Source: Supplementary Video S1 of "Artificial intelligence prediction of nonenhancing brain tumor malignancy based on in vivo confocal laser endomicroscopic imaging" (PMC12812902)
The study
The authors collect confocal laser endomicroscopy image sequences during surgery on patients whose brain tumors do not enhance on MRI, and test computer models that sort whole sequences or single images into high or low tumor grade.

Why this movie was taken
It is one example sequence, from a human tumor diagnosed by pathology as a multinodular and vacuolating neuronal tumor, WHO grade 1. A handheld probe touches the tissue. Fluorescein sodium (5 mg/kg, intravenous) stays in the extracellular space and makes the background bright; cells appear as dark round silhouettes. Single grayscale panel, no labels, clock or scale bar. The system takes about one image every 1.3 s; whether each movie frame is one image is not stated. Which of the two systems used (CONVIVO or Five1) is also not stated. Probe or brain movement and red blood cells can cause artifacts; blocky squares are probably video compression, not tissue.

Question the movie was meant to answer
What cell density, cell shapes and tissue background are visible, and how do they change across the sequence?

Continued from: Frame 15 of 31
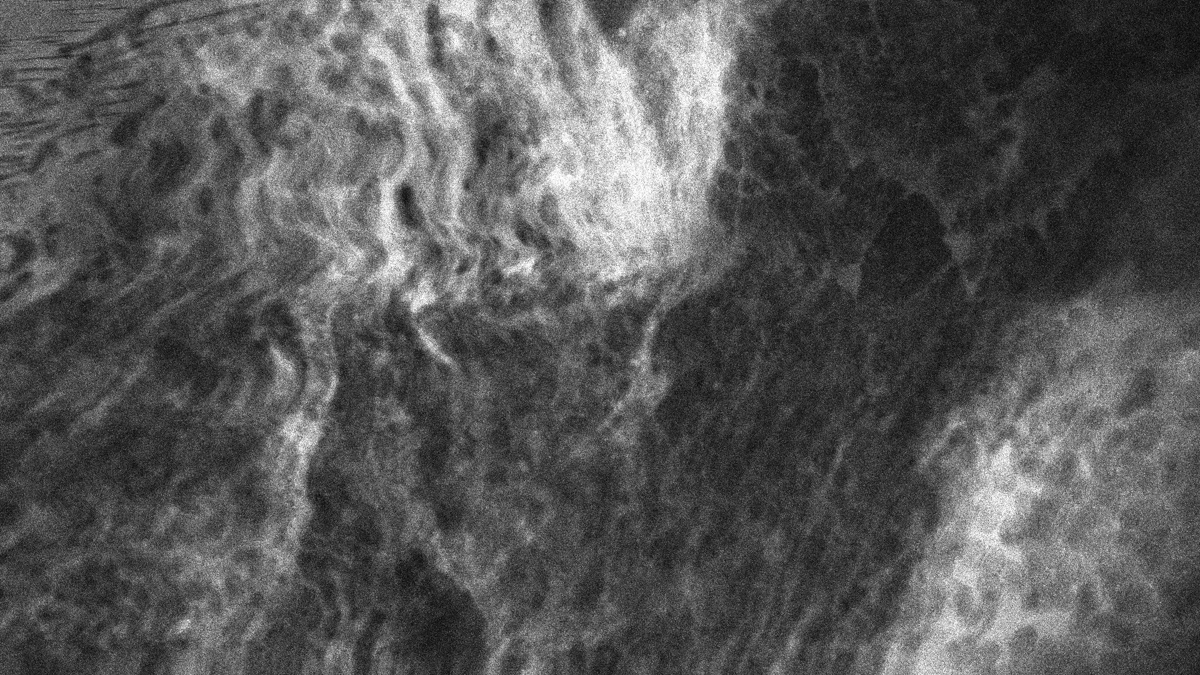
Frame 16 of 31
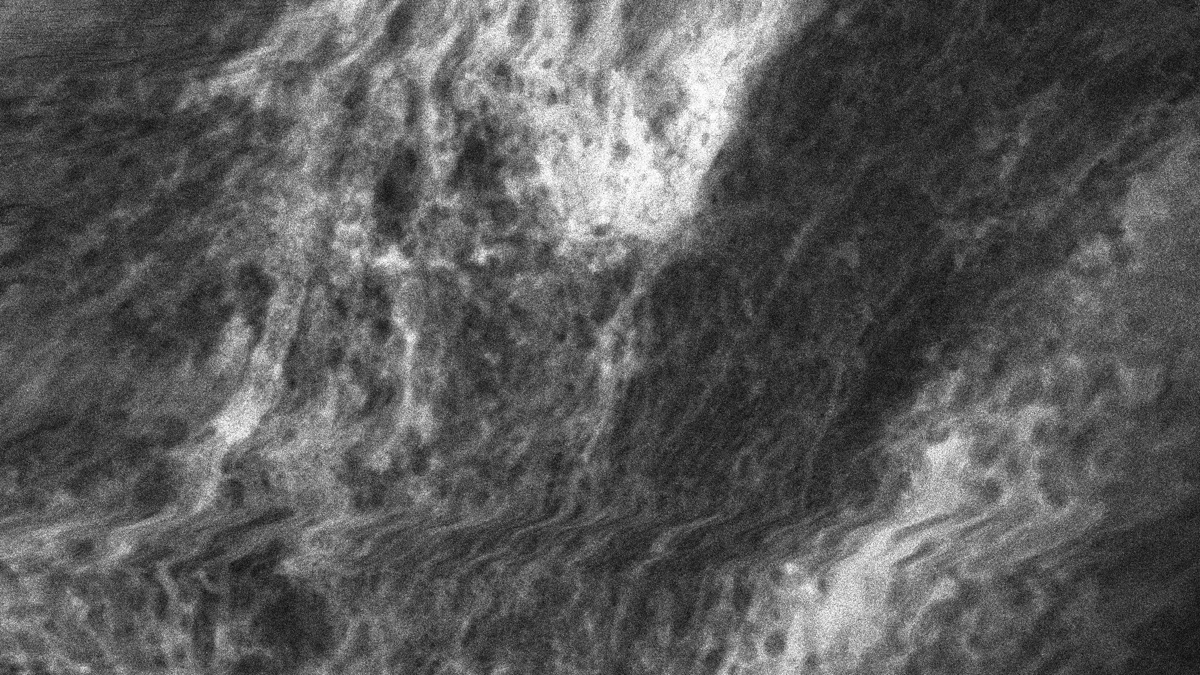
The tumor tissue settles for most of this scan, then slides sideways as one sheet. Strands, dark bodies and the dye-rich edge all slant together in one narrow band, and compact bodies reappear below it, so those spindle shapes come from motion and not from cell form.

Between the pale strands, many small dark bodies now stand out in fine mesh. My earlier impression that this layer held few bodies was probably too strong, since motion and focus had hidden them.

In the dye-rich tissue beyond the dim zone, fluorescein now outlines round-to-oval bodies, spaced apart with dye between them. They are only modestly wider than the dots in the brightest matrix, roughly 7–9 µm against 6 µm if the field is 475 µm wide, so size alone does not divide them into neurons and smaller cells. Because mesh holds them in this tissue layer, some are probably resident cells, but trapped red cells and vacuoles would look similar. Their spacing stays patchy and moderate, with no solid sheet.

The triangular nodes have nearly faded, which suggests a shift in focal depth and leaves their compartments unresolved.

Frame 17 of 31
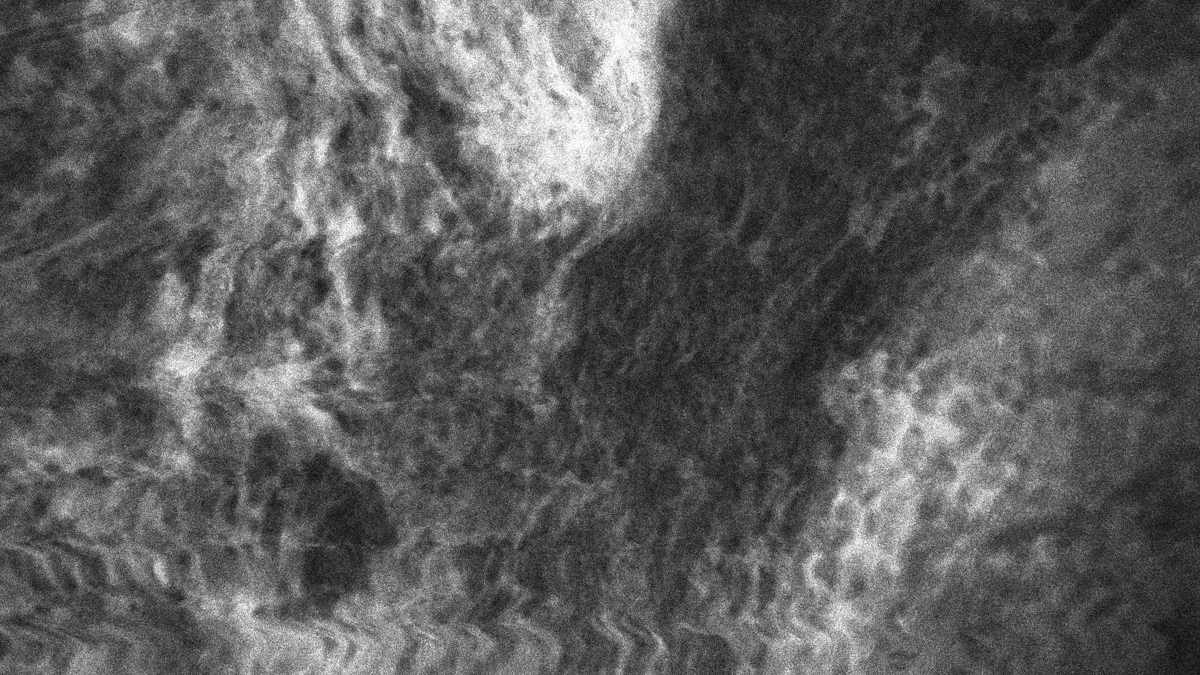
The tumor tissue stays essentially the same while the probe drags it a short way, and the dye-rich edge on the far side of the dim zone comes into better focus. There, fluorescein now forms a honeycomb of bright borders around closely spaced, round-to-oval dark bodies. Narrow dye-filled gaps between bodies that hold their places fit resident cells in tissue, but the bodies span the same size range as those seen loose in fluid, so packed red cells or small vacuoles remain real alternatives. This is a small, locally crowded group, not a solid sheet.

Rows of small dark bodies also appear along the oblique strands in the dim zone, perhaps cells lined up beside fibers or a small vessel; no flow can be read.

A lobed dark patch just beyond the lower end of the left strand, already partly visible, is now sharper and several times wider than the bodies. It may be a cell cluster, large vacuole or dye-poor area. Chevrons at the end of the scan record back-and-forth sliding, not cell shape.

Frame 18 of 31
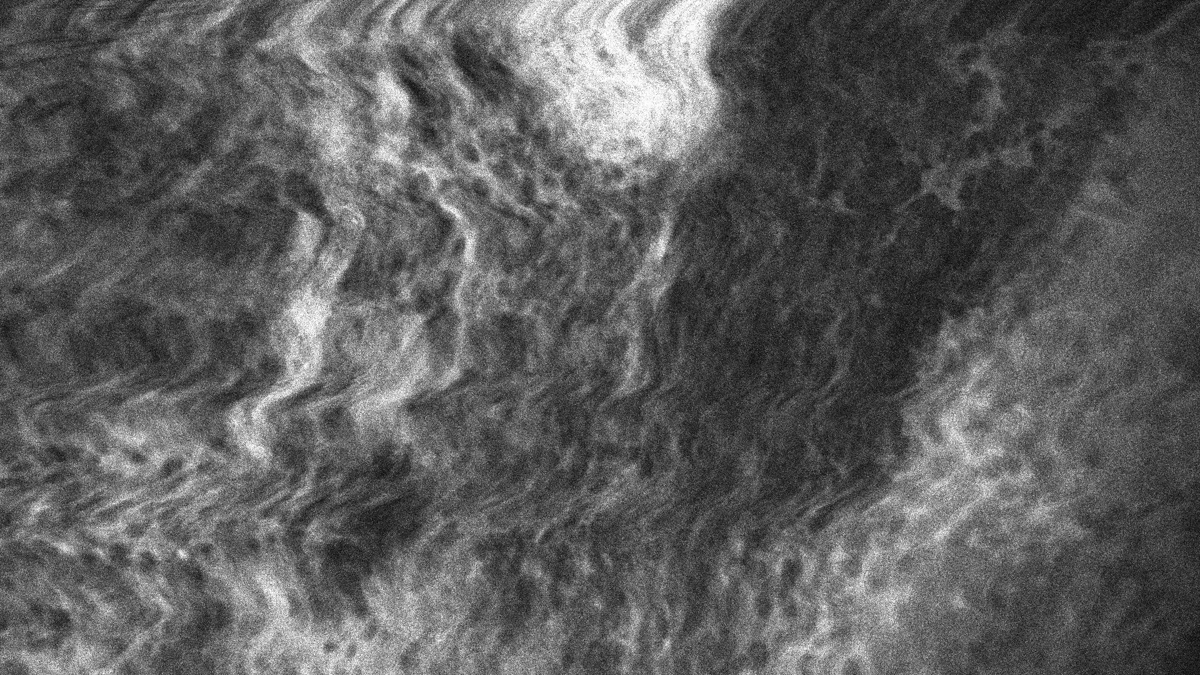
The tumor tissue keeps its layout but sways under the probe, and a slightly different layer comes into focus. Beside the very bright dye-rich area, fluorescein now separates a group of dark round-to-oval bodies that were blurred before. They lie close together with dye around each, varying somewhat in size, which fits resident cells held in matrix, though trapped red cells or small vacuoles remain possible. Cellularity there is moderate, and the clearer view does not mean that cells were added.

Below them, dye-filled strands have sharpened into narrow, roughly parallel lines. They could be small vessels or clefts between fibers; no flow is readable. They bend together at the same levels, so their waviness comes from motion.

The triangular nodes in the dim zone have returned, supporting focus rather than tissue change as the reason they faded. Meanwhile the honeycomb opposite has blurred, so its cells can no longer be judged, and the lobed dark patch is sheared and less defined, making its earlier outline unreliable.

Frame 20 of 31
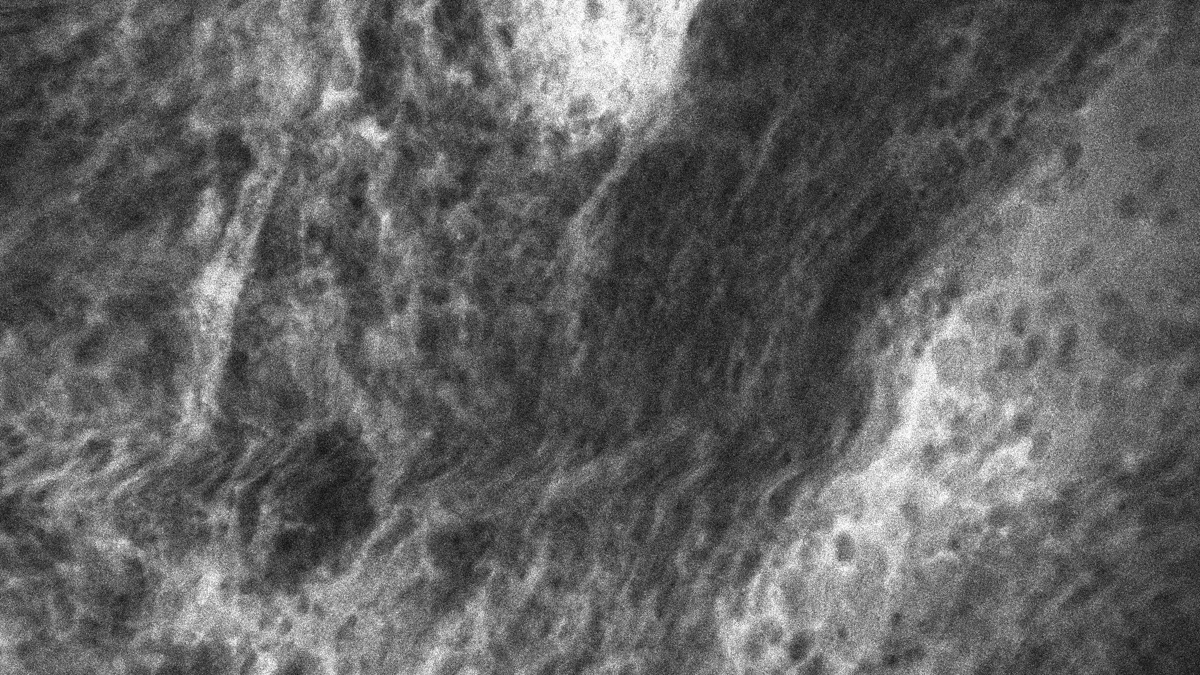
The tumor tissue settles under the probe and proves to be the same field seen near the start: the beaded strand, the pale area beside it and the large dark patch below it keep the arrangement they had before the compact bodies came into view. The tissue's structure is therefore stable over most of the sequence. The strand straightens from a zigzag into a smooth band, confirming that its waves came from movement; it could still be a small vessel or a dye-filled cleft.

Across the dim zone, fluorescein surrounds many dark round-to-oval bodies in the dye-rich tissue. Most are about 7–9 µm across if the field is 475 µm wide and lie apart, so density looks moderate, without a solid sheet. A few larger rounded outlines have grayer interiors, perhaps neurons or vacuolated cells partly out of focus. At the zone's upper edge, where the triangular nodes were, dye borders a row of small rounded compartments. This favors cells or small vacuoles over irregular gaps between processes.

The large dark patch has kept a rounded outline through the settling, so I was too cautious in calling its shape unreliable. Faint mottling inside makes a cell cluster or dye-poor tissue more likely than one empty vacuole.

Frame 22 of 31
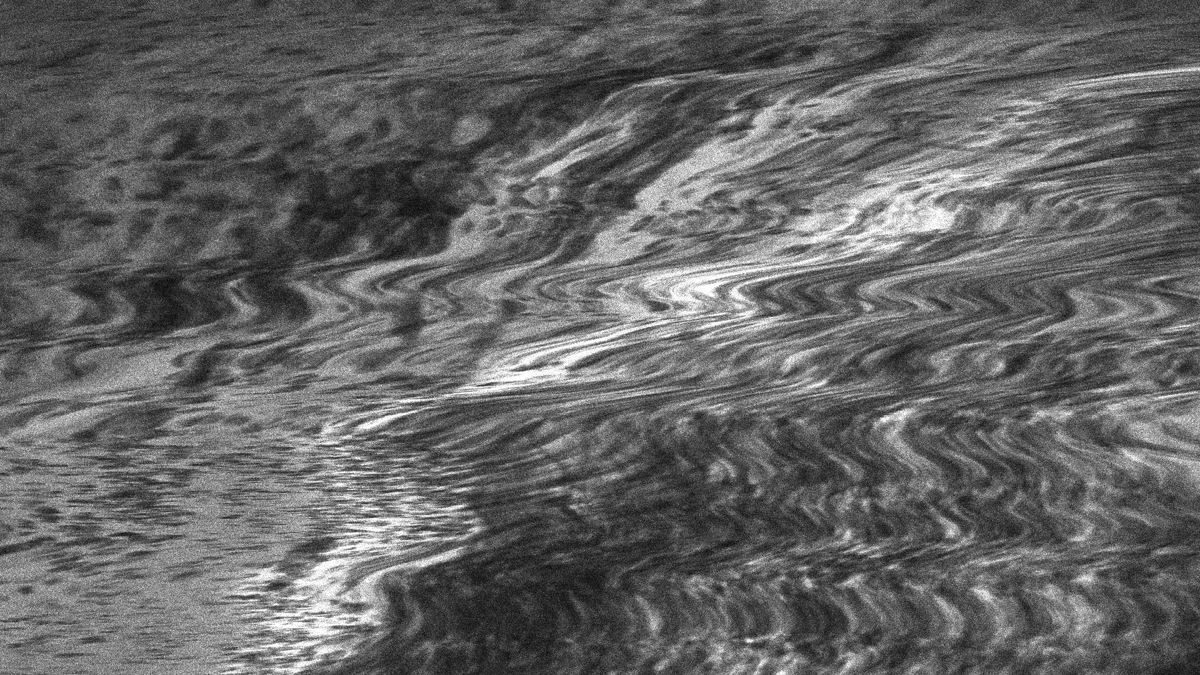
The tumor tissue first bends under the probe and then slides so far that its cells can no longer be judged in most of the field. As the slide begins, the large dark patch is drawn to a point while neighboring strands arc with it, so only its mottled content, not its outline, is informative. Opposite, fluorescein still separates round-to-oval bodies of varied size, some with grayer interiors, supporting moderate, patchy cellularity.

Shear then draws the matrix into long streaks and repeated chevrons, a back-and-forth sliding rather than real spindle cells or fiber bundles. A few rounded bodies survive in a dim, calmer area beside the shear.

By the end of the scan, a smooth, dye-filled pool with short, streaked bodies borders wavy tissue along a very bright edge. These are probably red cells in fluid moving separately from the tissue, with dye collecting at the surface. Whether this is the earlier pool or a new site cannot be told.

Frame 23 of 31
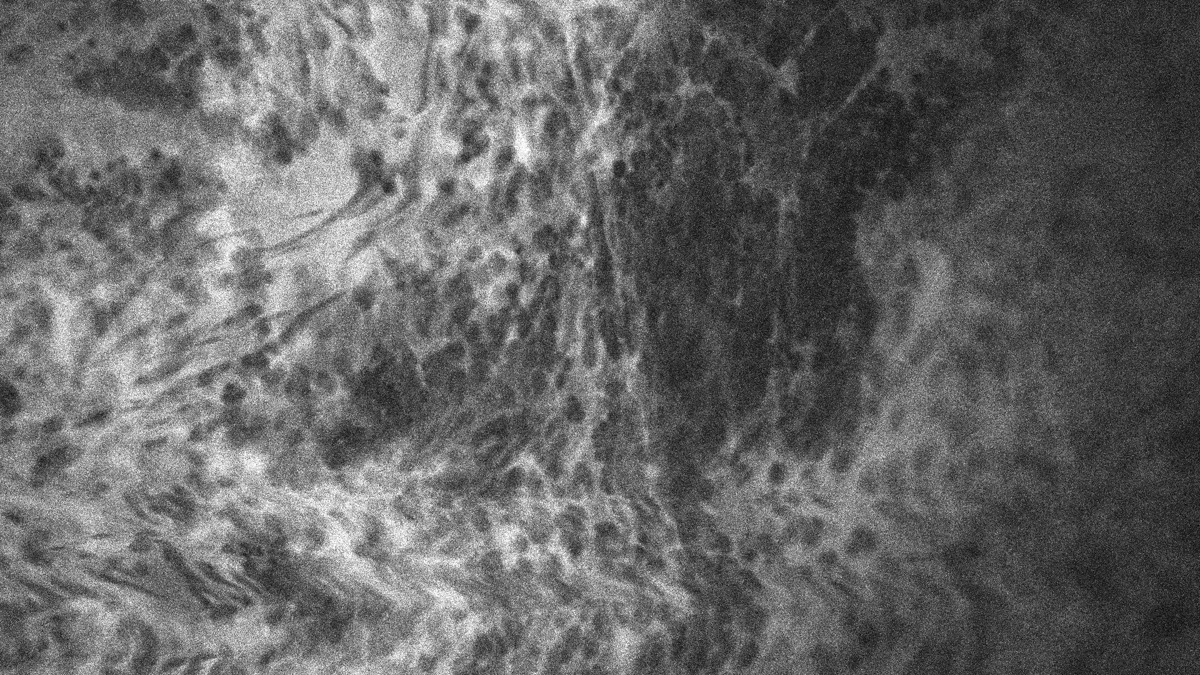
The probe comes to rest on the same field, with the layer of compact bodies in focus again. Many dark round-to-oval bodies lie singly or in grape-like clumps with dye between them. They were hidden by shear and focus, not newly added. Most are about 8 µm across if the field is 475 µm wide, matching bodies seen loose in fluid, so many are probably red cells on or among the tissue and the crowding overstates tumor cellularity.

Thin, dark, oblique strands fan through the dye-rich area, some appearing to reach round bodies. Compact bodies lie in the same scan lines, so whole-tissue shear cannot easily explain them. Similar dark strands formed at the fluid's edge earlier, so they are more likely red cells or clumps drawn out as they move through fluid than cell processes, though fibers are not excluded. The slanted bodies at the end of the scan also look motion-drawn.

The dim zone now has a scalloped edge and sharp internal strands, with dye-filled tissue on both sides. This favors dye-poor or tightly packed tissue over my earlier suggestion of poor contact, although its faint rounded compartments could still be cells or vacuoles.

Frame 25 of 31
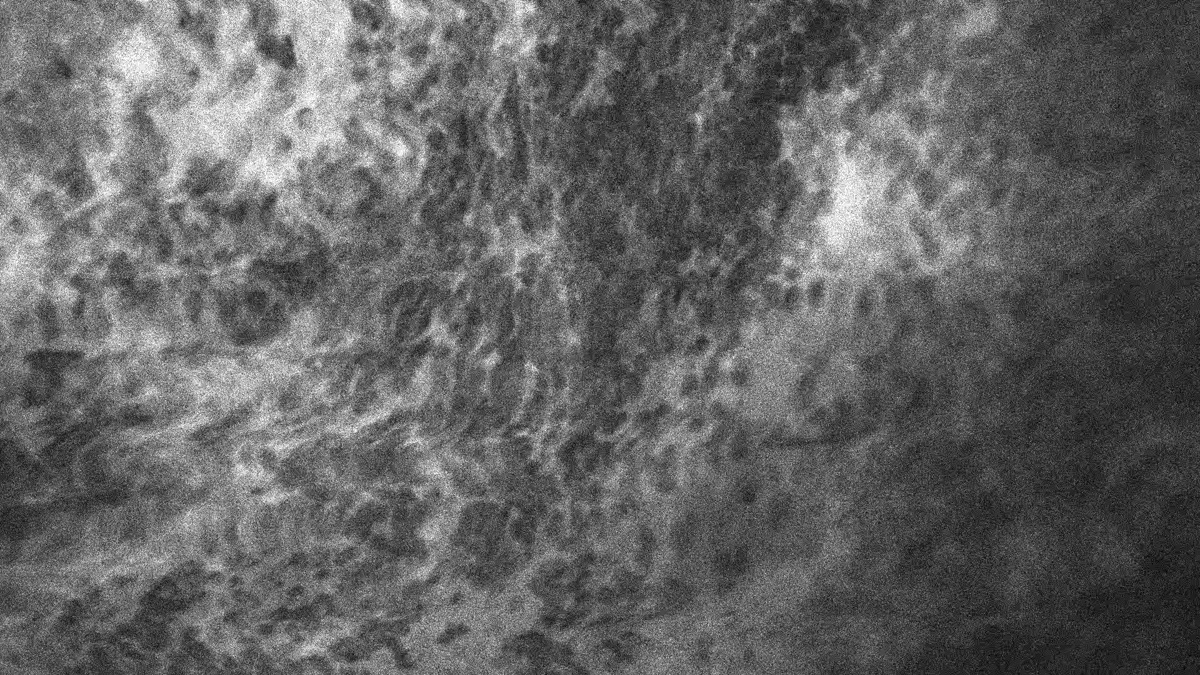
The tumor tissue slides back and forth under the probe, then partly settles with slightly different focus. Chevrons cut across cells, strands and dye alike during the slide, so they show shared movement and not cell shape. Once the tissue slows, fluorescein forms a bright pocket at the far edge of the dim zone, with dark round-to-oval bodies spaced around it and a short row of them just below. Dye probably fills a widened extracellular space there, newly in focus, though a small leak would look similar. The bodies could be resident cells, trapped red cells or vacuoles; their spacing is moderate.

The fan of oblique dark strands is no longer recognizable, while a few other slanting dark streaks appear elsewhere. That impermanence fits material drawn out by movement better than fixed cell processes, although a change of focus could also hide processes. The dim zone's sharp internal strands have blurred into finer mesh. In the dye-rich tissue opposite, a larger rounded outline with a mottled interior could be a neuron or a tight cell cluster. Below, small dark clumps lie in hazy, dye-filled matrix, so the bodies stay patchy, with no solid sheet.

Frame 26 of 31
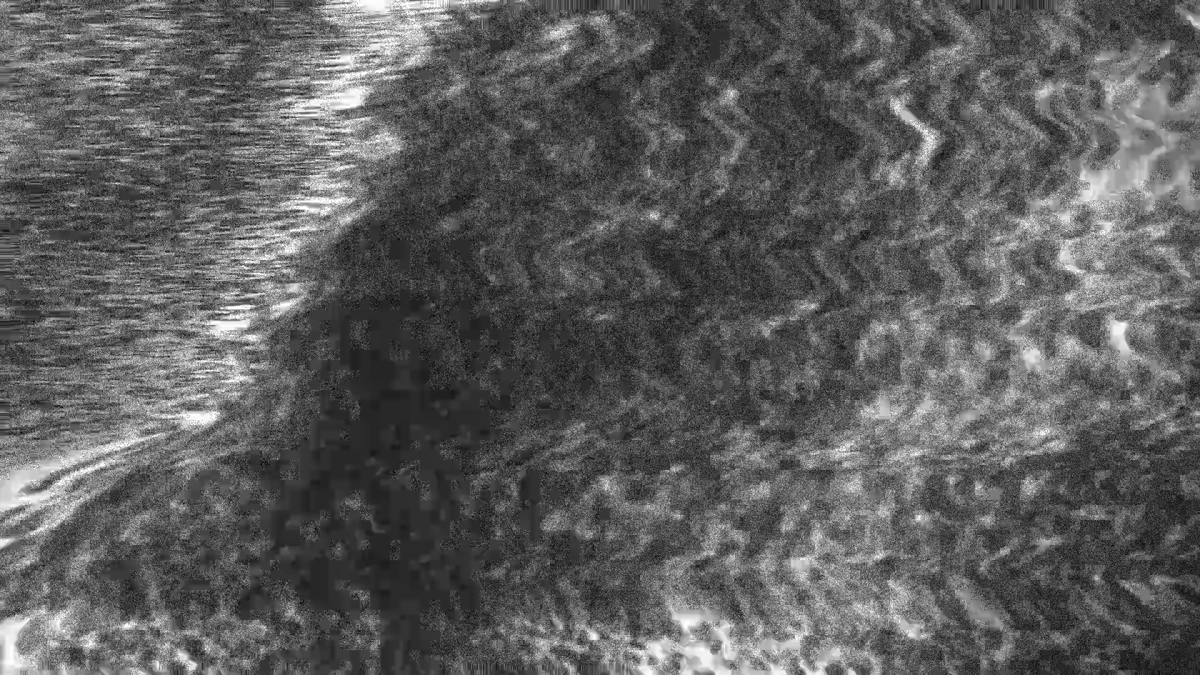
The tumor tissue slides under the probe again, bringing an edge into view where it borders fast-moving fluid. Beyond a slanting, very bright margin, fluid breaks into fine, dense streaks along the scan lines, while tissue in those same lines forms broader chevrons. The fluid therefore probably moves independently, with suspended red cells passing so quickly that each is caught in only a line or two. Such streaked fluid has bordered this tissue since the opening image and was just as marked during the previous large slide, so the movement is persistent rather than a new event. It could be flow in a large vessel or blood washing over the surface; no crisp vessel wall is clear. The bright margin may be cell-poor, dye-rich fluid, and smooth curved lines where the pool narrows could be flow along the edge.

Within the tissue, chevrons and blurred mesh hide cell shape, and the dark band beside the edge cannot be called cell-free because compression has erased its detail. At the end of the scan, compact dark bodies reappear in dye-rich mesh, locally crowded. As before, this may be the layer of compact bodies returning to focus, so cellularity has not demonstrably changed.

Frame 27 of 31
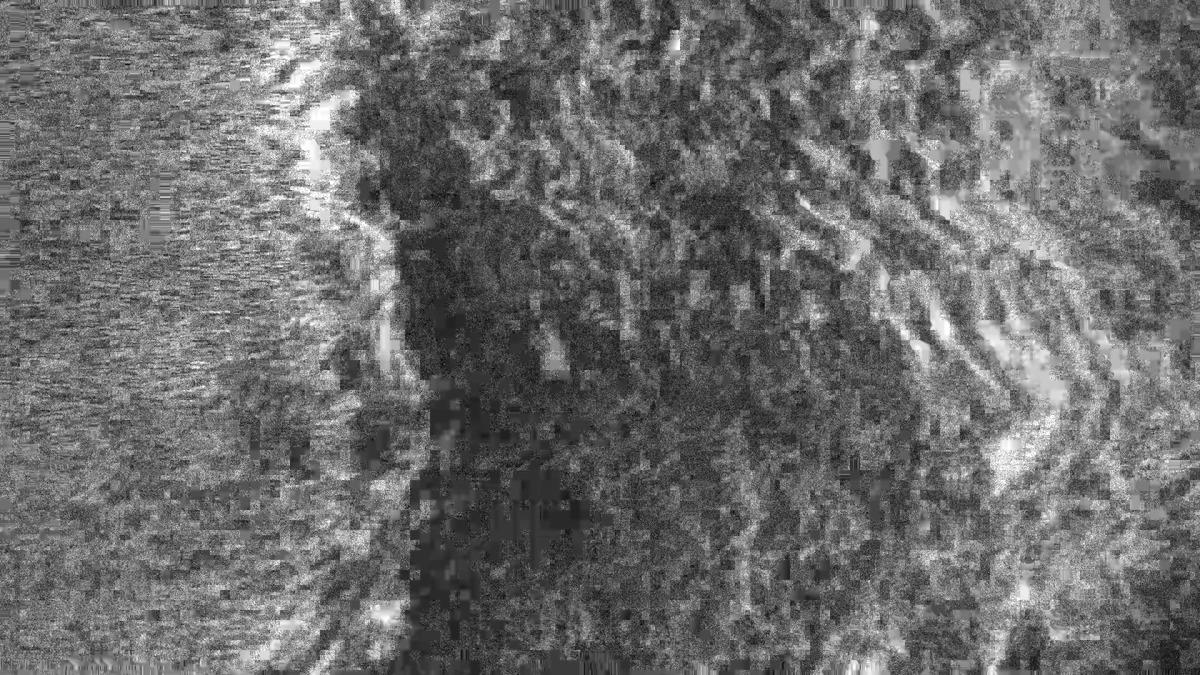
The tumor keeps its border with the moving fluid, but the tissue slides so that fluid now lies along nearly the whole edge. The very bright margin slants one way and then back at roughly the levels where strands deep in the tissue reverse direction. The margin therefore probably moves with the tissue, as dye held at a cut surface or vessel wall would.

Fine streaks persist in the upper fluid, supporting independent movement of suspended red cells, but lower down they fade into a grainy texture. No compact cells emerge there, so this is not good evidence that flow slowed; lost focus or compression could erase the streaks. With no opposite wall in view, a large vessel and surface blood remain equally possible. The smooth curved lines have vanished, weakening my suggestion that they traced flow.

Shear draws the dye-filled matrix into oblique bands, and the compact bodies seen at the end of the last scan are no longer readable. Cell density and shape cannot be judged here.

